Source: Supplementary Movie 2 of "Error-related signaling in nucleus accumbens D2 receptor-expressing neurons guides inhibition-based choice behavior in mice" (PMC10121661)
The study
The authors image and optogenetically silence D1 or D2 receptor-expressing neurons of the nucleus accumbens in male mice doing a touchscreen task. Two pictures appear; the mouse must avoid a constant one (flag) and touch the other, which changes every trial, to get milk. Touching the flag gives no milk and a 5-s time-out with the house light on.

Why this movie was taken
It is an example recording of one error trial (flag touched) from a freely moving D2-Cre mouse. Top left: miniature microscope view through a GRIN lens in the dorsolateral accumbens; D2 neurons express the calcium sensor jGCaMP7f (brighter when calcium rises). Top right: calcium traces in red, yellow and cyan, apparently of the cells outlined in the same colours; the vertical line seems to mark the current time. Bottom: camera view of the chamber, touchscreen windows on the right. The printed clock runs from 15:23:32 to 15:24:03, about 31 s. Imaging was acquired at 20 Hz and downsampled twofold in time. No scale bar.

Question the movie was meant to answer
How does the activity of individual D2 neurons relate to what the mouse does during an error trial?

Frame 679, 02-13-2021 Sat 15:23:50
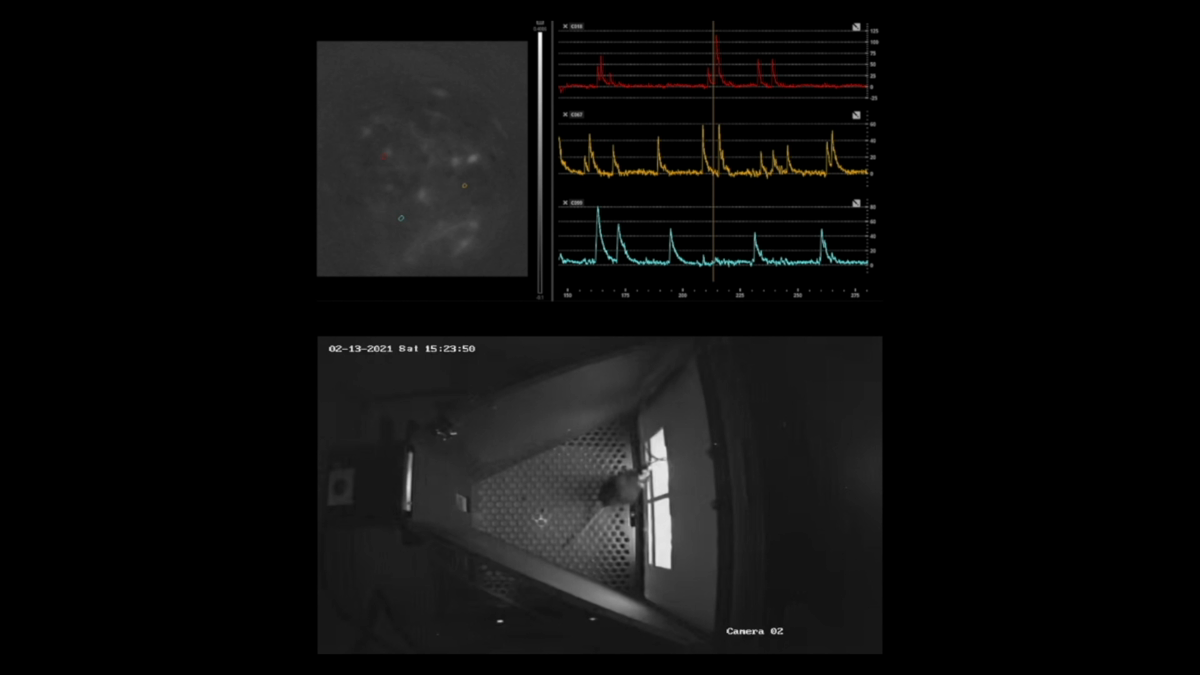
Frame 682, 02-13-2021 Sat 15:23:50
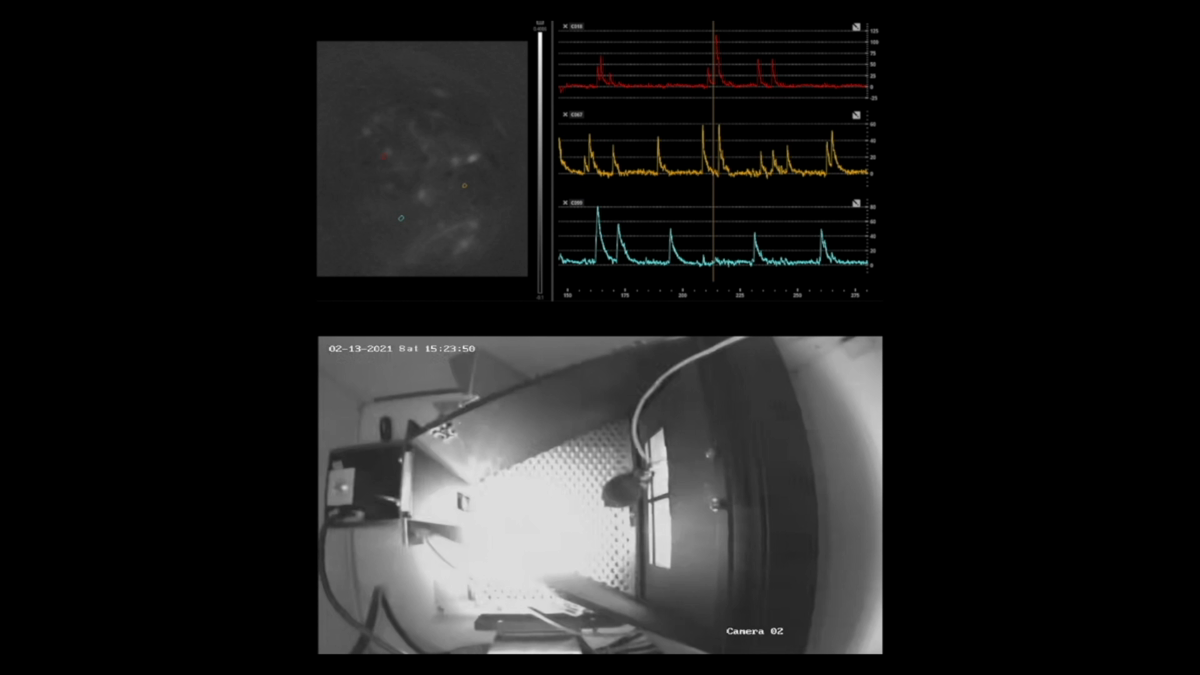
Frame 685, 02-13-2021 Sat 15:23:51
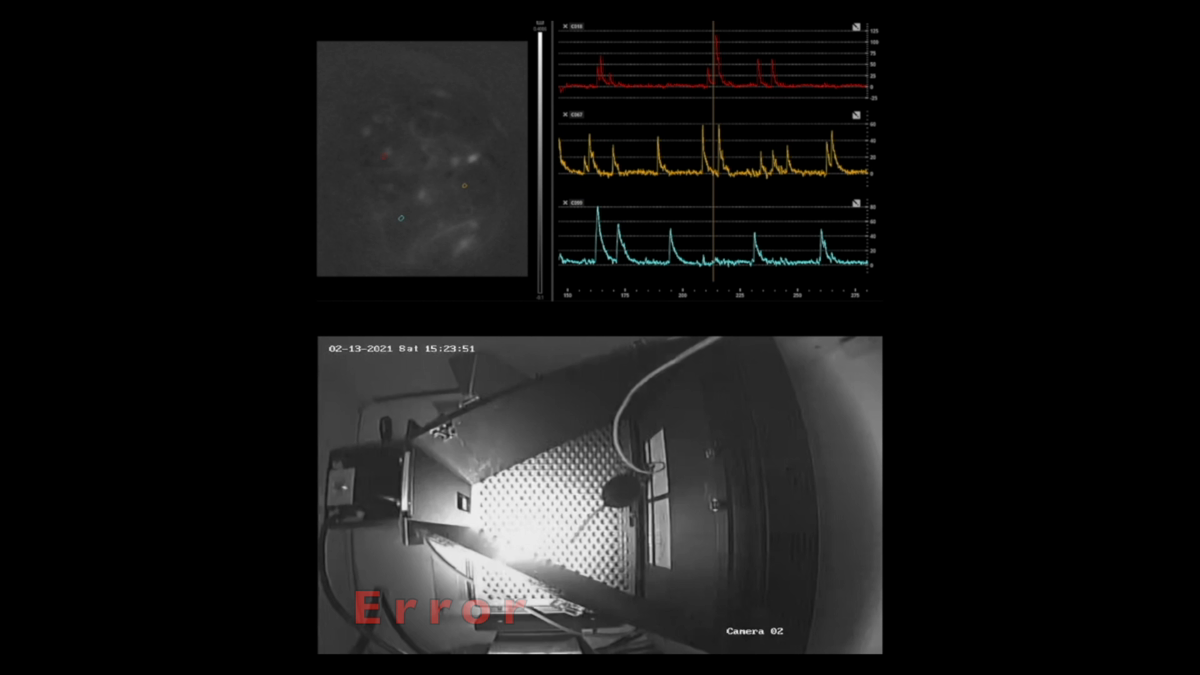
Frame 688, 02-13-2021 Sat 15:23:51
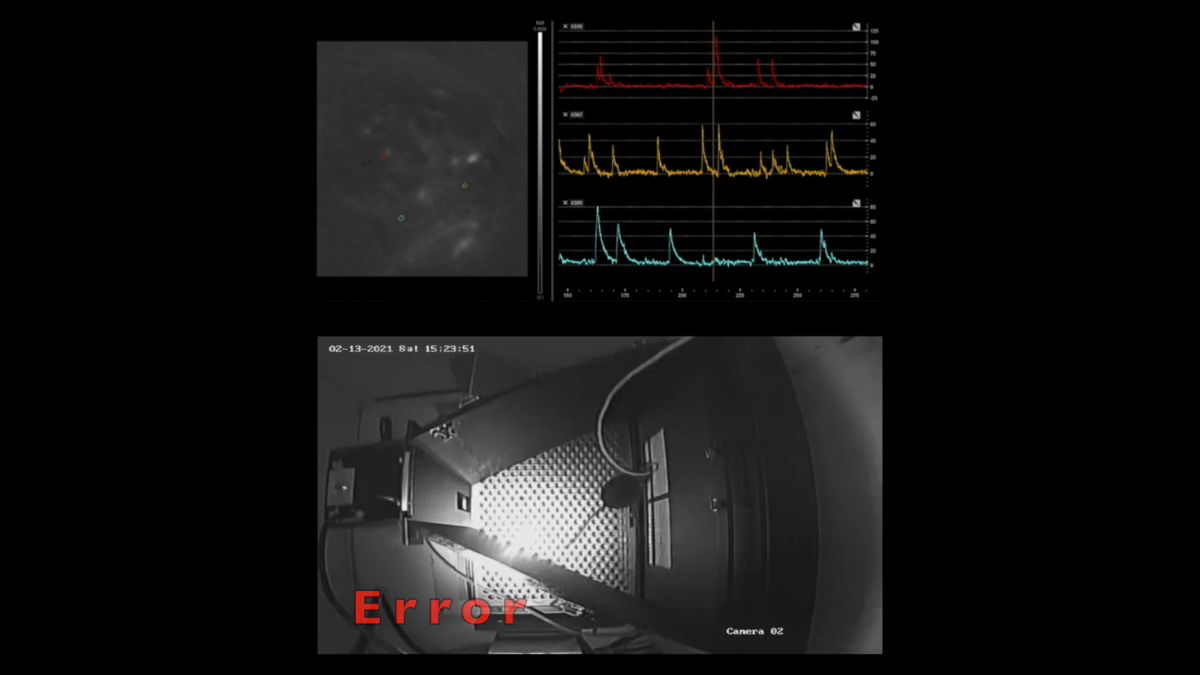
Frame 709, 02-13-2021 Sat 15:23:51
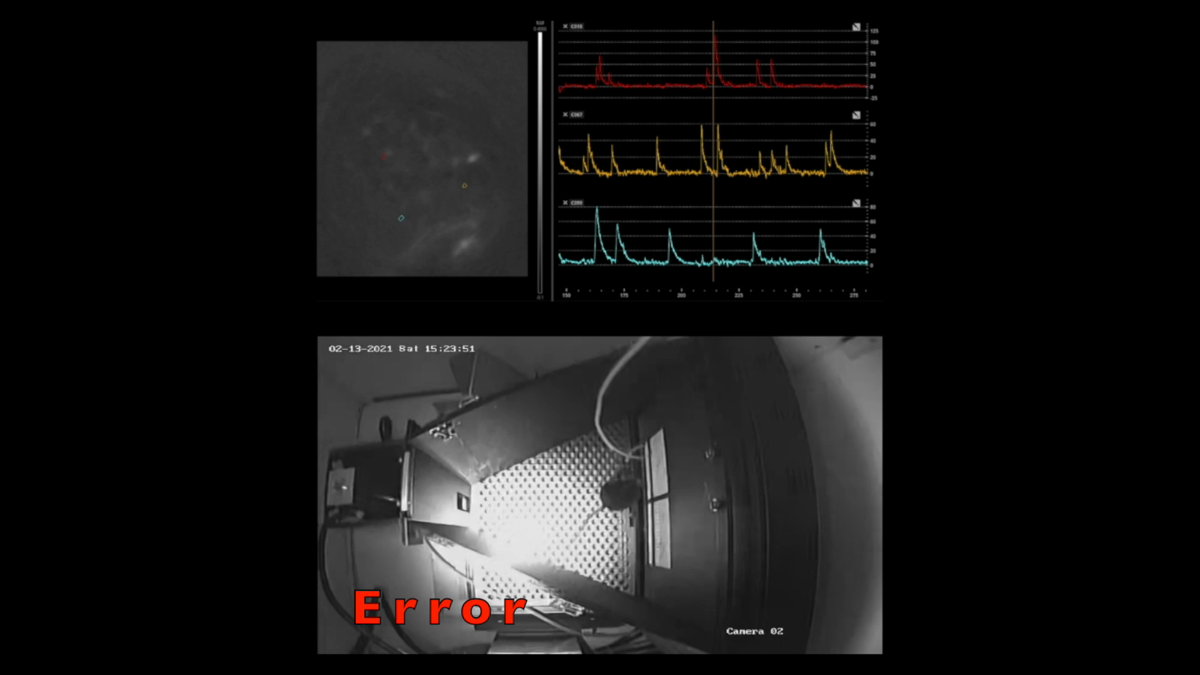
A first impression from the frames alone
A D2 neuron switches on during the swing to the wrong window, before any feedback. Seen: this cell appears once the mouse is swinging to the second window, is still rising before the house light comes on, peaks about 0.3 s after it, then falls. From the earlier notes: it stayed dark in the correct trial, although the mouse also switched windows before that touch. Inference: the cell could carry commitment to the flag, abandonment of the other picture, turn direction or target side. Any of these would be a pre-outcome signal that differs between the two trials.

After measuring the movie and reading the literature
One D2 neuron flashes near the wrong touch
In one error trial, one accumbens neuron lights up around the moment the mouse touches the wrong picture and it stays dark around the touch in one correct trial, but the brain and camera recordings are not aligned well enough to show that it fired before the mouse learned of its mistake.

The claim that this neuron fires before feedback cannot be tested with these movies, and what can be checked speaks against relying on it. It rests on a displayed lead of 0.4 s. In both movies the trace axis runs at half the displayed time. The two outcomes are 43.5 s apart on the camera clock but 38.6 s apart in the imaging after that factor is removed. Fig. 2d seems to plot these same two trials, with calcium about 1-2 s later relative to the response. I read that by eye and infer the match; if right, this flash falls after the feedback. One result goes the other way: the two trials' ensemble sequences match roughly at similar behavioural stages, so the missing 4.9 s is more likely lost frames than a 4.9-s offset of one movie. That does not rule out an offset shared by both.

The flash itself is real: one cell, one error trial. It leaves baseline between frames 667 and 669, has climbed most of the way when the light comes on at 681, peaks at 691 and decays slowly, with no whole-field step. After registration, the same spot is silent around the touch in the one correct trial (at most 1.7 levels against 41-44). It brightens again, weakly, near the end of the time-out.

The video improves the comparison. In both trials the mouse visits the lower window, swings to the upper one and touches there. Swing direction and target side are thus weakened as explanations, though one trial of each cannot remove them.

A difference between the two trials is not special to this cell. Of 79 sites, seven rose clearly in the 1.5 s before the touch: five only in the error trial, two only in the correct one, none in both. Against this deflation, the cell's rise is the largest of the seven, and I did not compute how rare that size is. The sites were also chosen for having an onset in one of the movies.

The general idea is in the paper: Type II D2 cells, 105 of 194, are more active on error than correct trials in the cue window, and the curves differ before the response (Fig. 3d). Silencing D2 cells in that period had no effect. Choice and redirection signals before outcome are also known from monkey ventral striatum and rat accumbens. I did not open the supplementary figure pages, including S4 with trial-by-trial cells.

Seen: a flash near an error touch. Untested: its cause, its coding and whether it precedes feedback.

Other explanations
1. Post-feedback signal displayed too early (about 45%; a sub-case of the best explanation). For: 4.9-s mismatch; in Fig. 2d the initiation-to-response spacings have nearly the movies' ratio (161:157 px; 389:378 frames), and the purple trace's small and large transients lie at about -3.3 and +3.8 s against about -4.4 and +2.8 s for the movie's red trace; a second pair (blue, cyan) shifts the same way by about 1.8 s. Against: trial and cell identity inferred by shape; read by eye; I found no figure counterpart for the movie's yellow trace; the ensemble sequences of the two trials match roughly at similar behavioural stages (r 0.2-0.5; error frame 400 to correct 369, 650 to 603), which argues against a 4.9-s offset between movies and for missing frames, though it cannot exclude an offset shared by both.

2. Pre-feedback commitment to the flag or abandonment of the other picture (about 10%). For: displayed 0.4-s lead; silence in 1 of 1 matched swing. Against: sync; 1 error trial; cell picked afterwards; 4 other cells also rose before this touch only.

3. Turn direction or target side (about 5%). Against: same swing and window in the correct trial, cell silent. One trial each cannot exclude it.

4. Optical artefact (<3%). Against: compact source, fast rise, slow decay, no global step.

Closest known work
PMC10121661 (source; opened, main text in part): nearest. Same neurons, task and error-correct contrast, with a pre-response difference in 105 of 194 cells. Left as new: only the timing of one unplotted cell against one video-tracked swing, and that timing is unproven.
PMC11255435 (opened, passages): rat accumbens reward-inhibited cells signal response direction on STOP-change trials, when movement is redirected. Differs: spikes, no D2 identity, accurate direction rather than error.
PMC4472856 (opened, passages): monkey ventral striatum; residual firing predicts choice in 11 of 124 neurons. Differs: species, gambling task, no cell type.
PMC8376296 (abstract only): states that accumbens cue responses encode vigor and proximity but not turn direction.

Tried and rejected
Light leak or gain step at house-light onset: none. Same cell at the correct trial's cue: centroid 5 px away, taken as a neighbour. Sync from residual brain motion against mouse motion: inconclusive, weak correlations with no consistent lag and no positive control. Ensemble alignment of the two trials: coarse band only. Trace cross-correlation between movies replaced by tick-label reading, with a similar shortfall. Not done, budget spent: digital measurement of Fig. 2d, rate of onsets as large as this one, supplementary figure S4.

